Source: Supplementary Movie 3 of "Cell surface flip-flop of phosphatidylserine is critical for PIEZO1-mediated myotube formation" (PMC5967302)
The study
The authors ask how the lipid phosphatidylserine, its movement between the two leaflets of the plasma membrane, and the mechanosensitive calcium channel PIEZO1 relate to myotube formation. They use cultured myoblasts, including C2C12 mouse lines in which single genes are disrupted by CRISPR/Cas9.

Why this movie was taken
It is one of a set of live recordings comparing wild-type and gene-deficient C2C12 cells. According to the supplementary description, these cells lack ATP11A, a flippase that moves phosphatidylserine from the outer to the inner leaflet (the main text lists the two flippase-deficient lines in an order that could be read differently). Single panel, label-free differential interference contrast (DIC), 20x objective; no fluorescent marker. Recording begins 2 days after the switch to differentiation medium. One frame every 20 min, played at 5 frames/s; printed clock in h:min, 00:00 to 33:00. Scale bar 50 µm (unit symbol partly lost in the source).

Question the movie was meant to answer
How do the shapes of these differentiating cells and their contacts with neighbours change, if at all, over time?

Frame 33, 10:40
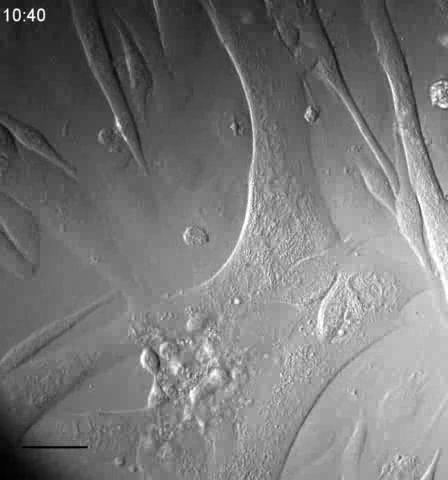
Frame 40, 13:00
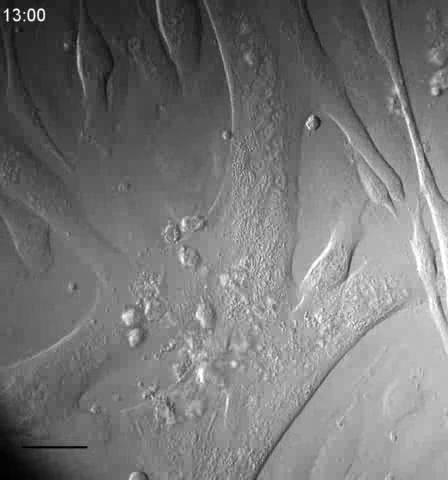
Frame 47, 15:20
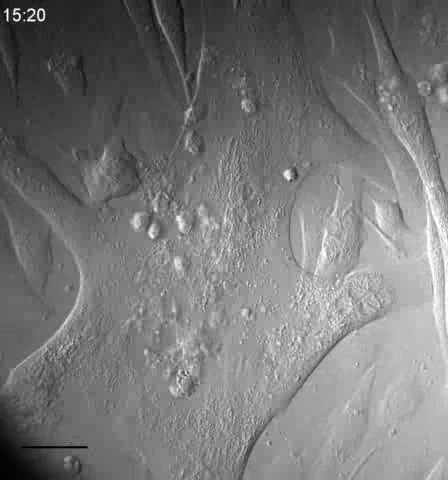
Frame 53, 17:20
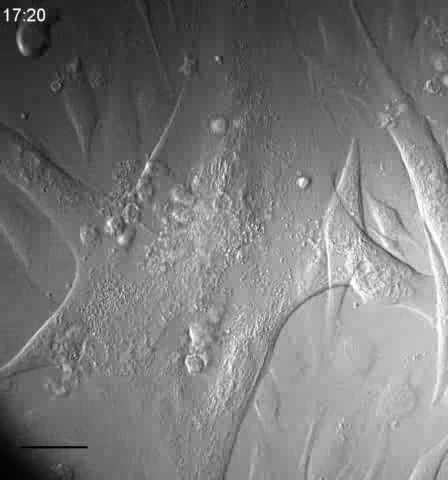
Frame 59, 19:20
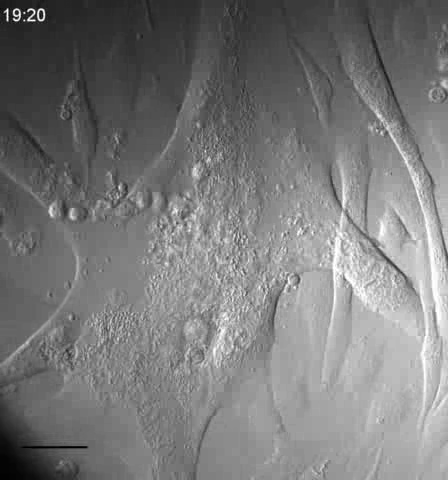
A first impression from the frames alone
The blunt-tipped bundle myotube disappears as the syncytium re-seals beside it: a possible overlooked second fusion. Frames: at 13:00-14:00 this myotube has a thick, bounded end beside the gap. By 15:00 the gap has shrunk to an oval window. Its border toward the bundle runs into the myotube's flattened flank, and the upper arm and this flank lie in one smooth sheet. By 16:00-16:40 no separate blunt myotube is recognisable. The notes treat its loss as flattening or retraction and the re-sealing as spreading of the syncytium. The shared time and place allow one explanation for both: the two merged. Flattening under or over the sheet remains possible, because thin overlapping sheets give little DIC contrast.

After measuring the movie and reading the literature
A second muscle cell zips into the sheet
In one recorded event, a blunt-ended muscle tube beside the giant cell sheet loses its inner border from base to tip over about four hours and becomes part of the sheet, probably by fusion, and the authors' own figure already outlines that merger.

Fusion cannot be proved here: the deciding test, exchange of dye between the two cells, is impossible in label-free DIC, and an added overlap control came out mixed. With that said, the one blunt-ended myotube in question (1 event) was probably lost by fusing with the syncytium, and the authors already outlined it.

For the first eleven hours the two have facing edges: a dark right edge on the syncytium's upper arm and a bright left flank on the myotube. From about 11:20-12:00, an hour or more before the interval named, both vanish at the top of the field. The loss then travels down the flank: row 80 by frame 39, row 100 by frame 40, row 120 by frame 42, row 150 by frame 46 (same order along the flank axis). The crotch descends at roughly 20 µm/h. The blunt tip stays in place meanwhile, so the myotube was not simply pulled out of view. Its far edge fades last, by frames 50-52. There is no drift or splice.

Could the sheet merely have covered it? Of two cell edges that the sheet overran nearby, one, on a thick cell, stayed clear and crossed the sheet's outline; the other, thin, faded within about four frames. Overlap can therefore hide a weak edge. The myotube's flank was strong, and when the sheet withdrew no thick myotube was uncovered, but a narrow spindle cell of unknown origin was. The uncontested fusion at frames 8-15 loses its boundary over 2-3 frames by the same measure. I put fusion at about 70%, cover at 15%, an earlier join above the field at 10%.

By eye, a similar merger is seen in the PIEZO1- and CDC50A-deficient movies, one example each. Wild-type myotubes also join, as coloured by the authors, though I saw no sheet there. With one movie per genotype, no cause is tested.

Supplementary Fig. 1g draws this myotube as separate at 5.7 h, joined to the arm above a tapering gap at 11.3 h, and inside one sheet at 17.0 h. The text reports excessive fusion and sheets; the reply to reviewers says that in Movies 2-4 myotubes too fuse with adjacent myotubes. Figs 1, 2 and 8 show the fixed-cell and in vivo counterparts. Myotube-to-myotube fusion has been filmed with labels and counted elsewhere (PMC7854756).

What is left is the direction and speed of one merger. Interest is low.

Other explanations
(a) Sheet spreads over or under the myotube, no fusion: about 15%. For: one of two covered edges fades under the sheet; a spindle appears near the old outer edge in f54-66; low contrast. Against: the thick covered cell keeps its edge; no thick blunt myotube is uncovered when the sheet withdraws. (b) Myotube flattens or retracts alone: about 5%. For: texture in its area falls. Against: stationary tip during the loss, loss starts at the base, and the arm's edge vanishes with it. (c) The two were already one branched syncytium joined above the field and only the web filled in: about 10%. For: the top is cut off; the authors outline them as joined by 11.3 h. Against: separate flanks almost to the top edge earlier and separate outlines at 5.7 h. (d) Drift, splice or similar artefact: under 1%.

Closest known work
Nearest: PMC5967302 (source, opened): same event outlined as merging in Supp. Fig. 1g; it lacks only timing and direction. PMC7854756 (opened): two-label live imaging and counts of myotube-to-myotube fusion under TGFβ inhibition; same kind of event, with the labels lacking here, different cause. PMC8693863 (opened in part): ERK inhibition, myoblast-to-myotube fusion in the passages read. PMC8834081 (not opened; search abstract): Piezo1 knockdown reduces fusion in muscle stem cells, opposite direction. Left as new: only the base-to-tip order and approximate speed of one merger.

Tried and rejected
Horizontal kymographs mix neighbouring edges at y=180, so row and axis profiles were used. At y=180 edge tracking jumped to another cell after f42; not used. Fixed-box texture falls in myotube and arm alike and cannot separate fusion from overlap. In the positive control, row 180 stays noisy (28-42 at f12-16) because granules enter the window; rows 200-235 were used. The covered thin edge is noisy at rows 220 and 250 after f50 (single spikes to 38 and 21 at f55-56, from granules), so only its fading at row 235 and in the pictures is used. Tracing the f54-66 spindle back failed: only faint lines at (305-320,60-95) from f48. Crotch speed is approximate because the flank also moves left. Full-field sheets were too coarse and were followed by crops.

